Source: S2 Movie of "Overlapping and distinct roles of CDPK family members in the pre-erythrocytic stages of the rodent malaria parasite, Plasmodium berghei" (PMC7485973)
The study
The authors tag individual CDPKs with an auxin-induced degron, so that adding the plant hormone auxin (IAA) triggers destruction of the tagged protein, and examine sporozoites and liver stages.

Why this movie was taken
It is a control for the auxin treatment itself. The sporozoites are from the Ostir1 line, which expresses the rice auxin receptor OsTIR1 but has no degron-tagged protein. They were dissected from mosquito salivary glands, kept with 500 µM IAA for 90 min at room temperature, mixed with BSA, spun onto an optical-bottom 96-well plate and filmed at 37°C with a 20x objective on a confocal microscope. S1 Movie is the vehicle-treated counterpart. Single greyscale panel; no fluorescent marker is described for this movie. The methods give about 90 frames at 1 frame per second, so about 90 s. No scale bar or clock is visible in the frames supplied.

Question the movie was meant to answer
How do control sporozoites behave on the substrate after IAA treatment, and do they move?

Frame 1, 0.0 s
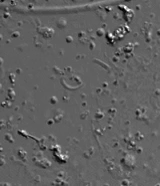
The sporozoite, the form of *Plasmodium* that mosquitoes inject into skin, is a slender, crescent-shaped cell that moves by gliding, without cilia or a change of shape. In earlier work, micronemes at its apical end release adhesins such as TRAP, which grip the substrate. A myosin A motor anchored to the inner membrane complex drives actin and the attached adhesins rearward, pushing the cell forward. Because the body and its subpellicular microtubules are curved, gliding on a flat surface usually traces circles. Albumin and warmth raise cytosolic calcium, which promotes microneme secretion, and CDPKs are candidate relays of that signal.

These parasites carry OsTIR1 but no degron-tagged protein, so auxin should have no intended target to destroy; the movie tests whether auxin plus OsTIR1 alone harms motility.

At this moment one strongly curved sporozoite lies in a crescent near the centre of the field, consistent with lying flat on the substrate, and a straighter rod nearby is probably a second. A faint, thin filament below them could be a third, but is uncertain. The surrounding granules and clumps are probably salivary gland debris. A single frame cannot show whether any parasite is gliding, or even firmly attached.

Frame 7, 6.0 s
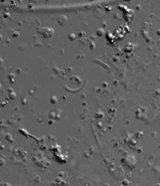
The curved sporozoite is actively gliding: between the two frames it makes about two laps of a tight circle, its crescent lying successively along the lower, right and upper-left parts of the same ring, most simply read as counterclockwise. It keeps its bend while nearby clumps stay put, so drift cannot explain this. Myosin A is probably pulling actin-linked adhesins rearward continuously, with front attachments forming and rear ones releasing fast enough to avoid a visible stall. Auxin with OsTIR1 has therefore not disabled the motor in this cell.

At the nominal frame rate it covers roughly a body length per second, faster than the 1–3 µm/s usually reported, so the true frame interval may be longer. Sampling about three positions per lap also leaves direction slightly uncertain.

The straighter rod and the thin filament stay in place; if they are sporozoites, they are not gliding now. The round particles that shift are probably drifting passively.

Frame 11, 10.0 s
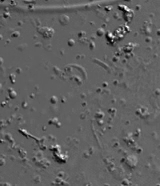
The curved sporozoite keeps gliding without slowing, completing about one and a third further laps. Its crescent moves from the lower part of the ring to the upper right, then the left, then back to the bottom and the upper right again. About a third of a lap per frame supports the earlier counterclockwise reading, as the reverse direction would need roughly twice the speed.

Because each lap falls almost exactly on the last, the cell is probably held close to the substrate throughout, making and releasing adhesions at balanced rates. In other work, sporozoites strongly favour one turning direction, attributed to a tilted apical polar ring and an asymmetric microtubule array. This cell's constant handedness would fit that built-in polarity.

The rod and the thin filament still do not move. If they are sporozoites, this movie cannot yet say whether they are attached but inactive, or dead, and it does not tie their stillness to auxin.

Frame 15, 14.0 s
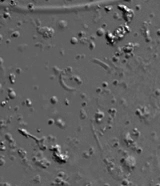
The curved sporozoite keeps gliding at a steady pace, adding about one and a half counterclockwise laps and bringing its total to roughly five. Its crescent advances by a little over a third of a turn per frame, from the upper right of the ring to the left, the lower right, the top and then the lower left. The bend and the circle stay the same, and the cell passes the granules at the ring's edge without being deflected.

Several small particles nearby wander or separate over the same seconds, so the fluid lets loose objects move. The parasite's fixed circle therefore points to continued adhesion. Gliding this long probably needs fresh adhesin from micronemes. In other work, rhomboid proteases cut adhesins such as TRAP at the rear, freeing the cell and leaving protein trails. Neither secretion nor trails can be seen here.

The rod and thin filament still do not glide, so the evidence for preserved motility after auxin rests on one cell.

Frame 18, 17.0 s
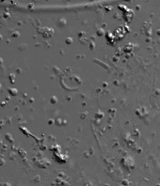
The curved sporozoite is still gliding productively: it makes a little over one more counterclockwise lap, for roughly six in total. Its crescent passes from the lower left of the ring to the right, over the top, and back round to the bottom, slightly beyond where it began.

The three advances are all close to a third of a turn, the last slightly longer at a little under two-fifths, so traction is about as even as before. In other work, sporozoites build traction at adhesion sites and speed up when those sites give way (PMC12884444). Any such surges here are too small or too brief to show at this sampling. No stall is seen, so attachment and release probably remain coordinated.

The rod stays fixed while loose particles nearby drift, so it is probably stuck to the substrate. It is noticeably shorter than the gliding cell, which leaves its identity uncertain: perhaps a tilted sporozoite, perhaps debris.

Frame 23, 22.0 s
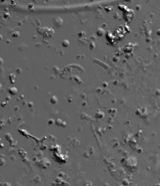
The curved sporozoite sustains its gliding, adding about one and two-thirds counterclockwise laps for a total of roughly seven and a half. Its crescent moves from the lower left of the ring to the right side, over the top and back to nearly its starting place in three frames, then repeats the right and top positions. The last step is a little shorter, too small a change to call slowing.

The crescent looks more tightly bent at the lower left than at the right or top, on both passes, so "keeps its bend" may have been too strict. The flexible body may bend slightly as adhesion sites load and release, although direction-dependent contrast could hide its ends.

Continued circling suggests that motor activity and adhesion turnover remain well matched in this cell after auxin. The rod and thin filament still do not glide, while small loose particles jostle nearby.

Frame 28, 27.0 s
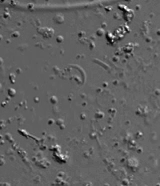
The curved sporozoite keeps gliding at a strikingly even pace, adding about 1.8 counterclockwise laps for a total of a little over nine. Its crescent goes from the top of the ring to the lower left, right, upper left, bottom and upper right, always slightly more than a third of a turn. The ring has not shifted, so grip and release probably remain well balanced, with no sign of the motor running down after auxin. In skin, such persistent motility lets sporozoites migrate through tissue and reach blood vessels; on flat plastic or glass it closes into circles.

The crescent now shows a long, full bend at the upper right, and one end was faint while it passed the upper left. That weakens my suggestion that the body flexes: hidden ends probably explain much of it.

The rod remains still. The thin filament also stays in place while a drifting round particle comes to rest against it, so it shows no motility of its own.

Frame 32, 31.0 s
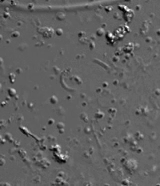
The curved sporozoite keeps gliding without visible fatigue, adding about one and a half counterclockwise laps for a total of nearly eleven. Its crescent passes from the upper right of the ring to the left, the lower right, the top and then the lower left, with fairly even steps on an unshifted circle. Myosin A therefore probably still has enough ATP, actin filaments and surface adhesin to work nearly continuously after auxin.

The granules at the ring's upper-left edge look more tightly gathered when the body lies over them, but the larger ones keep their places as it passes. The parasite is probably just covering the smallest, outermost granule, so there is no clear sign that it drags them. In other work, beads bound to the sporozoite surface are carried rearward; these granules seem fixed to the substrate instead.

The round particle resting against the thin filament has drifted off again, so it was not firmly bound. The filament and the rod still do not glide.

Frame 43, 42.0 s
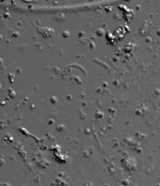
The curved sporozoite is still gliding on the same circle, probably adding about three and a half counterclockwise laps for a total of roughly fourteen and a half. This count is inferred, because some positions within laps are unseen, but the crescent's order of lower left, upper right, lower right, upper right, lower right, left and top fits about a third of a lap per second. That is about a tenth slower than the brisk stretch from 22 to 31 s, and close to the average of the earlier laps. The motor and adhesion turnover probably still keep pace after auxin, with no sign of arrest.

The granules at the ring's upper left again look gathered when the body lies on the left side, but the larger ones do not move. Overlap by the passing body probably explains the look, and active surface transport has no support here.

The rod and thin filament keep their places while round particles drift nearby, so both are probably stuck down but not gliding.

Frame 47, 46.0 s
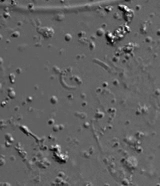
The curved sporozoite keeps gliding at an unchanged pace, adding about one and a third counterclockwise laps for a total of nearly sixteen. Its crescent passes from the top of the ring to the lower left, the lower right, the top and the lower left again. Three steps now carry it almost exactly one lap, so motor output and adhesion turnover still look steady after auxin.

The granules at the ring's upper left lie by the cell's leading end when it is at the top and by its rear a second later. The larger ones stay in place throughout, so the cell is most simply sliding past material fixed to the substrate rather than carrying it backward.

The rod remains still. The thin filament now seems to continue as a faint line well beyond a sporozoite's length, making a fibre or debris strand more likely.

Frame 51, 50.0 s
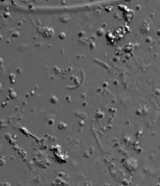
The sporozoite is still gliding without a stall, at the pace it has held since about 31 s. It adds about one and a third counterclockwise laps, for roughly seventeen in total, moving from the lower left of the ring to the lower right, over the top, down the left and back to the lower right. Three steps bring it back to its earlier place or slightly short of it. From 31 s on, the cell has covered about a tenth less per frame than in the brisk stretch before, possibly from slower release of rear adhesions or a small fall in motor output. The difference from the opening laps is only about a twentieth, and nothing links it to auxin.

The new event is inside the ring: the small clump that sat at one fixed tilt through all the earlier laps flattens as the body passes over the top at 48 s, tilts back, steepens with the body at the lower right and then settles. The clump has probably come partly loose, so the passing parasite now pushes or tugs it, by contact or through the fluid, and visibly exerts force on its surroundings.

The rod and thin filament remain still.

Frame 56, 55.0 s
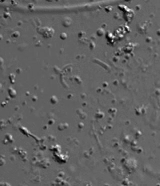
The sporozoite is still gliding, at the same slightly gentler pace it has kept since about 31 s, with no deepening into a stall. It adds about one and two-thirds counterclockwise laps, for between eighteen and nineteen in total, passing from the lower right of the ring over the top, down the left, and round again. After three steps it returns almost exactly to its earlier place, or just short of it on the left, where it once overshot. The difference from the opening laps is only a few percent. Slower adhesin release or a small drop in motor output could cause it, and nothing here ties it to auxin.

The inner clump again flattens, tilts back and flattens in step with each pass. It recovers each lap, so it is probably loosely tethered and displaced by the cell, directly or through fluid, rather than carried away along its surface. The larger upper-left granules keep their places as the body crosses them, so they appear more firmly stuck.

The rod and thin filament remain still.

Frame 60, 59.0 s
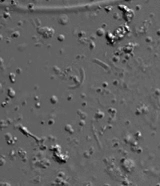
The sporozoite has regained a brisker pace, so the gentler gliding from about 31 to 55 s was temporary and not the start of a decline. It glides about one and a half more counterclockwise laps, roughly twenty in total, moving from the left of the ring to the lower right, over the top, down to the lower left and then to the right side. Three steps once more carry it past a full lap, and no step is short enough to suggest a pause. Adhesions that load and then release more readily could produce the faster stretch, as could irregular frame timing; either way the cell never stops. A motor or adhesin supply running out would be unlikely to recover so quickly, so auxin with OsTIR1 still shows no cost to this parasite.

The inner clump still tilts and flattens as the body passes, which supports local pushing or pulling. The rod and thin filament stay put while a loose pair of particles turns in the fluid.

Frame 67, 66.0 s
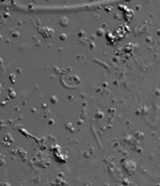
The sporozoite is still gliding on its established circle, and the apparent jump backward at 62 s is not a reversal. The crescent goes from the right side over the top to the lower left, then the same two views, top and lower left, come again at 62 and 63 s with every loose particle back in place. Those two frames are a repeat, so they hold no new behaviour. From 64 s the cell carries on counterclockwise, from the right over the top to the lower left, which makes about 1.6 true laps and a total of nearly twenty-two.

The file's clock therefore runs two frames ahead of the parasite from here on, but the earlier changes of pace are not explained by this repeat. Because the recording skips nothing obvious around it, the stronger conclusion stands: this auxin-treated parasite keeps its grip, curvature and handedness, so OsTIR1 plus auxin has not visibly impaired it. The rod and filament remain still, so they add no evidence of motility.

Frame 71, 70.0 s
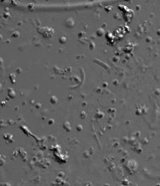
The sporozoite keeps gliding on its circle after auxin, adding about one and a third counterclockwise laps for roughly 23 in total. It moves from the lower left of the ring to the right, over the top, back to the lower left and then to the lower right. Loose particles follow smooth paths over the same seconds, two of them closing together and parting again, so frame order looks reliable here and the handedness is secure.

Both times it returns after three steps, the cell lands close to a full lap or slightly short of it. A small dip in speed, perhaps from slower release of rear adhesions, is possible, but uneven frame spacing remains an alternative. Myosin A and adhesion turnover are evidently still sustaining nearly continuous traction.

The rod and thin filament stay still. A faint curved thread toward the far edge of the field, already dimly visible some fifteen seconds earlier, is clearer now. It keeps roughly the same place while coming in and out of sharpness, which fits a slack fibre near the focal plane better than a gliding sporozoite.

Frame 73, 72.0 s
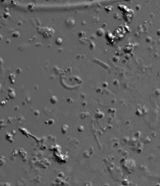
The sporozoite is still gliding on its fixed circle after auxin, adding about two-thirds of a counterclockwise lap for roughly 24 in total. Its crescent moves from the lower right of the ring over the top to the lower left, with a second step that looks longer than the first. Adhesion sites that hold and then release could cause such unevenness, but frame timing is too uncertain to show it. The unchanged curve and circle suggest that the front keeps gaining grip as fast as the rear lets go.

The clump inside the ring flattens while the body is over the top and tilts again at the lower left, repeating its earlier lap-linked response. Elsewhere, a small particle closes on a larger round one, as expected from passive drift.

The faint curved thread near the edge has become fainter without travelling along its length, so it gives no sign of gliding and remains unidentified. The rod and thin filament are still.

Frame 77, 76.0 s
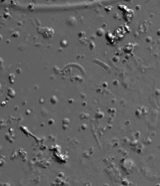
The sporozoite keeps gliding on its fixed circle after auxin, adding about one and a half counterclockwise laps for between 25 and 26 in total. Its crescent moves from the lower left of the ring to the right side, the upper left, the bottom and then the top. Three steps now carry it clearly past a full lap, so the slight shortfall at 70 s did not persist. Running down of ATP, actin turnover or adhesin supply would not be expected to reverse like this, and uneven frame spacing could explain the small speed differences. The unchanged circle suggests that front adhesions still form as fast as rear ones release, even at the quicker pace.

The inner clump flattens again as the body crosses the top, repeating its lap-linked response. The small particle that had closed on a larger one moves away again, as expected of passive drift. The rod and thin filament remain still, so evidence of preserved motility still comes from one cell.

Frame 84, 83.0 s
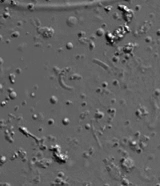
The sporozoite is still gliding on the same circle after auxin, adding about two and a third counterclockwise laps for roughly 28 in total. Its crescent moves from the top of the ring to the lower left and the lower right, then through the lower left, right and top to the lower left again. It returns to about its earlier place after three steps, so this cell shows no net slowing late in the movie. Myosin A, actin turnover and adhesin supply therefore probably remain sufficient.

The inner clump changes its behaviour. It flattens and shifts toward the ring's left side as the body passes over the top at 82 s, but this time it does not tilt back when the body reaches the lower left. The parasite has probably pushed it onto a new resting place.

Two round particles nearby slide over one another until they appear as one, probably overlapping at different depths. They drift freely while the parasite repeats one flat track, which again points to adhesion.

The faint thread near the field's edge is visible again but has not clearly advanced, making active gliding unlikely. The rod and thin filament remain still, and auxin cannot be blamed for that without knowing what they are.

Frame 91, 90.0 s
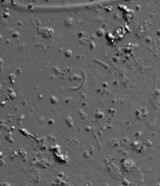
The sporozoite ends the movie still gliding on the same circle, adding about two and a third counterclockwise laps for roughly 30 in total. Its crescent passes from the lower left of the ring to the lower right, over the top and round again, and returns at the end almost exactly where it lay two laps earlier. The earlier small speed differences therefore left no lasting trend, and myosin A traction and adhesion turnover probably stayed matched throughout.

The inner clump now lies flat through two further laps, wherever the body is. It has probably settled out of the cell's reach or stuck down again after being displaced.

The two round particles that had merged now lie side by side and then turn, confirming that they only overlapped while drifting. The faint edge thread changes outline without a clear advance, which suits a loose fibre better than a gliding parasite. The rod stays fixed.

Auxin plus OsTIR1 thus permits sustained gliding in this cell. One glider cannot give the fraction of motile parasites or exclude a mild effect; that needs counts against the vehicle control.

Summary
A sporozoite glides when surface adhesins released from its micronemes grip the substrate and a myosin A–actin motor under the membrane drives them rearward. Its curved body closes that path into a circle. This is known from other work; no molecule is visible here. One crescent-shaped parasite circles from the first second to 90 s. It completes about 30 counterclockwise laps on nearly the same ring, roughly a third of a lap per frame, with no visible stall. Its pace drifts by less than a tenth around the average: brisker from 22 to 31 s, gentler to 55 s, brisker to 76 s and then average again, so there is no run-down. The backward jump at 62 s is two repeated frames. Loose particles drift meanwhile, so the repeated track reflects adhesion and self-propulsion. Its steadiness suggests balanced attachment and release, with adequate energy and adhesin. A small clump inside the ring stays fixed until 47 s, rocks as the cell passes from 48 s, and lies displaced and flat from 83 s. A short rod and a thin filament nearby never glide; neither is securely a sporozoite.

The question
Partly answered. After auxin, at least one OsTIR1 sporozoite attaches and glides in sustained circles for the whole movie. The frames from 0 to 6 s establish movement; its positions at 22, 46, 70 and 90 s show the same track late on. Auxin plus OsTIR1 therefore does not abolish gliding, so a complete arrest in a degron line could not readily be blamed on the treatment alone. The vehicle-treated counterpart shows two sporozoites circling, at least one of them also at about a third of a lap per frame, so no gross difference is apparent. One glider here and two there cannot give the motile fraction or exclude a modest effect on speed or attachment. That needs counts from many fields.

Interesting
1. The parasite covers about a third of a lap, roughly a body length, per nominal second. Other work gives average speeds near 2 µm/s for wild-type sporozoites circling on glass (PMC4943629). Vehicle-treated sporozoites in the study's other movies circle at about a quarter to a third of a lap per frame too, so an unusually fast cell is unlikely and a true interval of several seconds is the better explanation. I am fairly sure of this. Original timestamps and pixel size would settle it.

2. The cell probably exerts force on loose material. The inner clump changes tilt as the body passes between 48 and 82 s, then stays flat as if pushed to a new place. I am moderately sure, because the clump had ignored some fifteen earlier laps and must first have come loose. The granules beside the track are not evidence for this: they look gathered when the body overlies them, but the larger ones do not move. Optically trapped beads and traction-force imaging would test it.

3. Turning direction never reverses, consistent with built-in chirality. In other work sporozoites circle counterclockwise, and lines with fewer microtubules turn clockwise more often (PMC6669926). I am confident for this cell, but not for the population. Faster sampling would remove the remaining ambiguity from seeing three positions per lap; scoring many cells with known image orientation, alongside microtubule mutants, would test the cause.

